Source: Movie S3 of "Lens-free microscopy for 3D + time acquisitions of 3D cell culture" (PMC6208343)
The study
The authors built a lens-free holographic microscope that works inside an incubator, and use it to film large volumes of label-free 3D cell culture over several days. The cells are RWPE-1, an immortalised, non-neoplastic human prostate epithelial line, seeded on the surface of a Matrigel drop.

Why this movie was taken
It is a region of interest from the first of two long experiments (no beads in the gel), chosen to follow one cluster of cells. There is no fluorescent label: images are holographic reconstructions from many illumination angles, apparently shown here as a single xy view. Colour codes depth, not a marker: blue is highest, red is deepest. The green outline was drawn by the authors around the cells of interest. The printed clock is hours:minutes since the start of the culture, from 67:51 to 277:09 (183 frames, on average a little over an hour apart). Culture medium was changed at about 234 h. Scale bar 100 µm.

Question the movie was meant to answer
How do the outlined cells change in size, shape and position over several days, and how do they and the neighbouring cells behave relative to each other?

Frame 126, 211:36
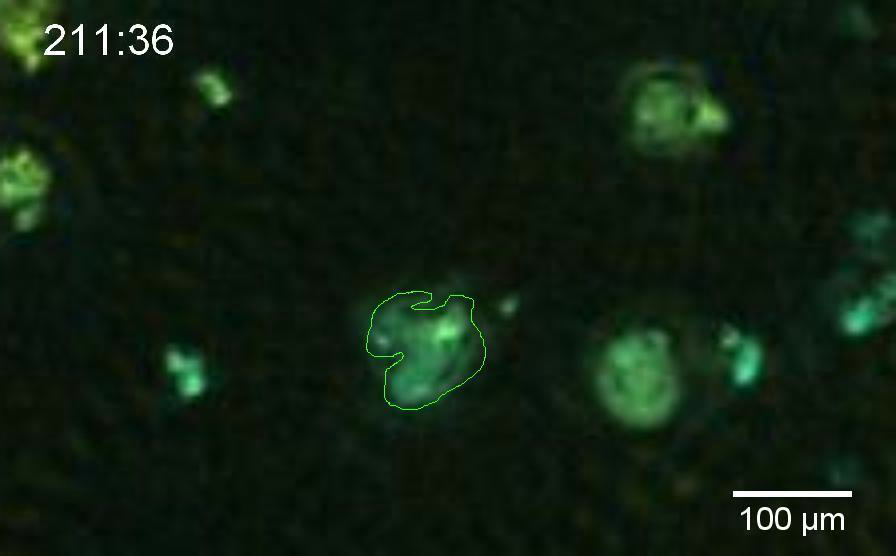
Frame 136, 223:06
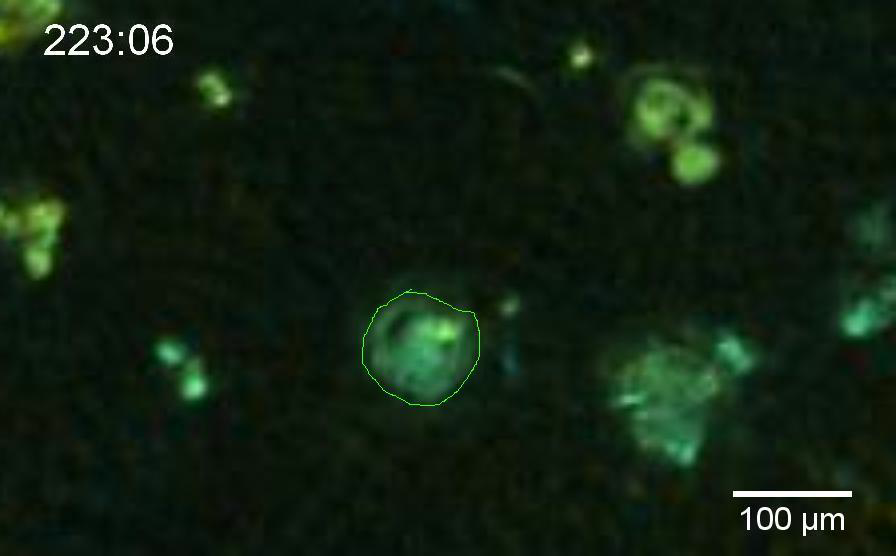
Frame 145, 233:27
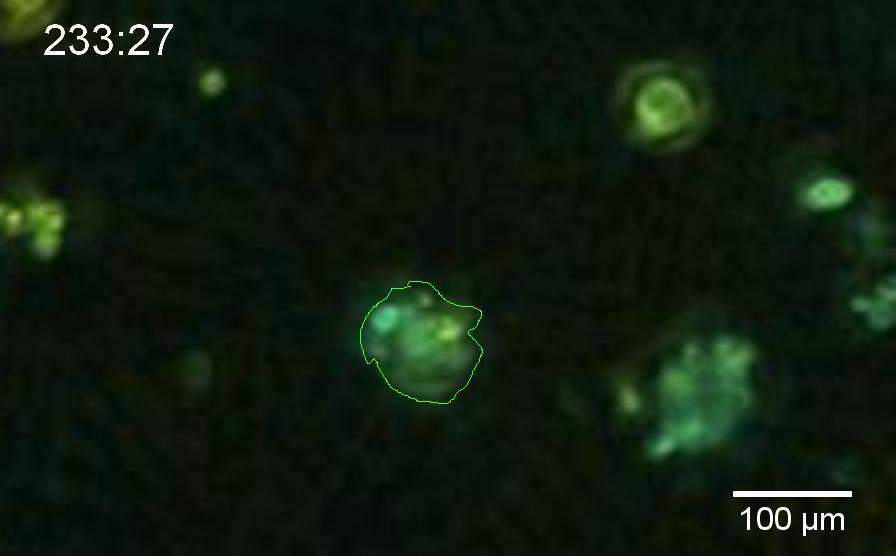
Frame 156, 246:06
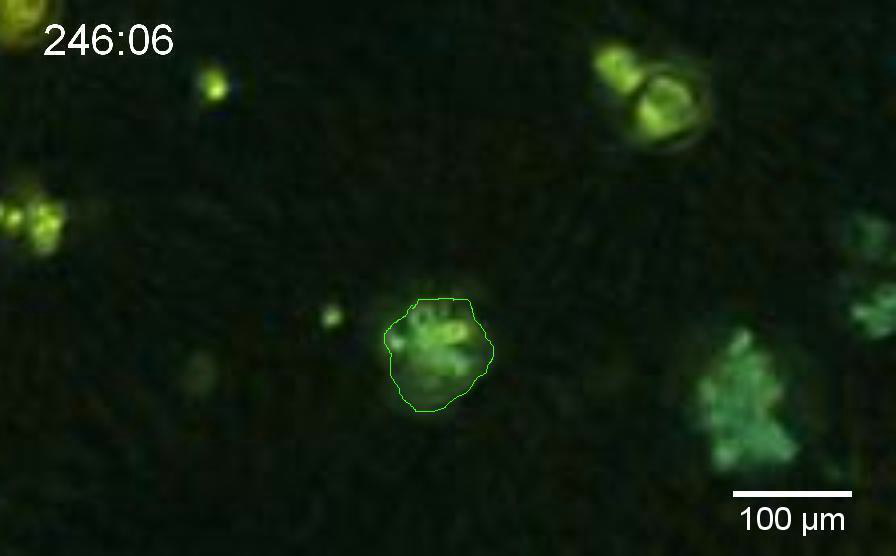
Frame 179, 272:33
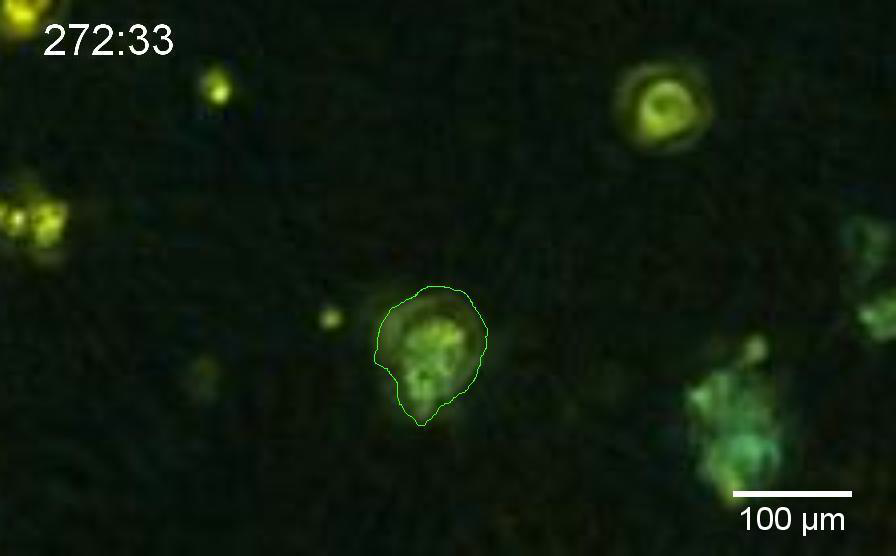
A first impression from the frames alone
A smooth sphere that kept its place for six days breaks form, spreads and migrates as an irregular mass. Seen: a smooth, growing sphere about 70-80 µm wide shows a surface bump by 198:57, has bright elongated cells on its flank at 213:54-217:21, is angular and about 100 µm wide at 223:06, and then moves roughly 100 µm from its old site as a ragged mass. The change starts about 20 h before the medium change, so that change cannot be the trigger. Established: acini are usually held quiet by basement membrane and polarity. Inference: loss of that confinement, overgrowth past a size limit, exhausted medium, or contact with the nearby chain could start it. Such late, spontaneous acinus-to-migrating-mass conversion in a non-neoplastic line deserves a count.

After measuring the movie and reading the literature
A quiet cell ball spreads and creeps away
One smooth ball of non-cancerous prostate cells sat still and grew for six days, then lost its round outline, spread to about one and a half times its area and crept roughly 100 µm as a ragged but cohesive mass, for reasons the movie cannot show.

What was not tested comes first. I did not make a blind, exhaustive count of spheres, score a second dish, or have any stain for basement membrane, polarity or viability. The cause of the event is therefore open.

The event itself is real, for one sphere of one. Beside the outlined group, a smooth sphere holds its place and grows from about 43 to 69 µm (half-max, S1 scale). A bright bump appears on its margin at about 197 h and largely resolves by f126. From about 213 to 216 h a bright streak and pointed tips appear and the sphere becomes ragged. Its area rises about 1.5-fold, then falls back somewhat at the end. It travels about 90-112 µm in 34.5 h, depending on which scale bar is trusted, against at most 6 µm of background drift. The S3 bar conflicts with S1 by about 24%. Part of the gain comes from a doublet absorbed after the outline had broken.

The stated refuters mostly fail. The object is continuous, so no other cluster replaced it. A sphere that does vanish, the hollow one in S1, turns into a pale shell within about four frames; the focus mass stays bright and active for 60 h, though late dying cells are possible. The medium change at 234 h comes too late to start it.

The wide field of the same dish gives a small, eye-picked sample. Four smooth spheres that kept growing all lost smoothness, at about 127 to 216 h, but only two clearly became large ragged masses. None of six small spheres did, though three of those became lobed. The large hollow sphere vanished instead. This argues against culture age as the sole trigger and only hints at a role for growth. Three ragged clusters went the other way and rounded up, so the change may be one arm of reversible remodelling.

Two converters start with a marginal bump and no visible incoming cell, which would fit a local breach, but other readings remain.

The source paper reports cohesive migration of other aggregates and the outlined group, not this sphere; its Fig 3 panels of this region stop at 132 h. Its medium held 50 ng/mL EGF and serum. EGF drives benign MCF10A acini to breach and disperse (PMC8070162), so the kind of event is known. What is left as new is an unperturbed, multi-day record of it in one prostate sphere.

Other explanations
(1) Another cluster arrives over the sphere. Under 3%. The object is continuous, and the doublet joins after the outline broke.
(2) Dying or disintegrating sphere. About 7%. A positive contrast exists: the hollow sphere at (763,327) turns into a pale shell and vanishes in about 4 frames (f51-54). The focus mass stays bright, extends tips and moves. Against my reading: it becomes patchy and smaller by f183 with yellow bright bodies that may be dying cells, and there is no viability marker.
(3) Medium change as trigger. Excluded for onset; may affect later movement.
(4) Medium exhaustion or culture age as sole trigger. About 10%. The other growers lost smoothness about 30-85 h earlier, and some small spheres stayed compact to the end. A contributory role is not excluded.
(5) Contact with or signals from neighbours. About 20%. The doublet fuses late, but the outlined group sends lobes toward the sphere at f117-119, and (738,262) had adjoining cells. Neighbour distance was not scored across spheres.
(6) Gel deformation drags it. About 5%. Background drift is no more than 6 µm, but local gel strain was not measured.
(7) Depth-focus artefact making a rough mass look smooth earlier. About 5%. Area and displacement changes persist, but halos limit surface detail.
(8) One arm of reversible remodelling. About 40%, compatible with the best explanation: 3 ragged clusters at (738,495), (275,425) and (575,475) became round.

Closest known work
Nearest opened: PMC8070162 (passages read). Benign MCF10A breast acini stay quiet or undergo invasive transition after local basement-membrane disruption; EGF raises incidence to up to 82%, about two-thirds stay non-invasive without it, and a mature membrane protects. Same: non-malignant acini, only a fraction converts, local start, EGF context. Differs: acini placed on elastomer and driven by stiffness or EGF over about 30-45 h.
PMC6208343 (source, opened): cohesive migration of aggregates made by merging, not of a long-quiet sphere.
Abstract openings only: PMC12849879 (stiffening around mature normal mammary acini triggers invasion), PMC3944432 and PMC8394122 (MCF10A acini, TPA and actin protrusions), PMC2364090 (smooth spheroids of normal prostate PNT2-C2 in Matrigel).
Left as new: one continuous, unperturbed record of a long-quiet RWPE-1 sphere converting in place. No RWPE-1 paper reporting this was found in 7 searches of titles and abstracts, a limited search.

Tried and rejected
Fixed-threshold sizing overstates diameter and merges neighbours, so half-max was used. The depth test by hue residual was within scatter; a check, its first run, printed nothing. 'Arriving cell triggers breach': no visible arrival at f111-116 in S3 or f101-105 around (157,637) in S1, where a satellite on the opposite side disappears just after the bump appears, so its role cannot be ruled out. (215,505)/(228,485) is a merger of two spheres and was not counted. A size threshold as a rule was rejected: the hollow sphere breaks it, and starting size does not predict. Loss of roundness as a mark of growers was rejected: 3 of 6 small spheres became lobed. The S3 scale bar was rejected as sole ruler.

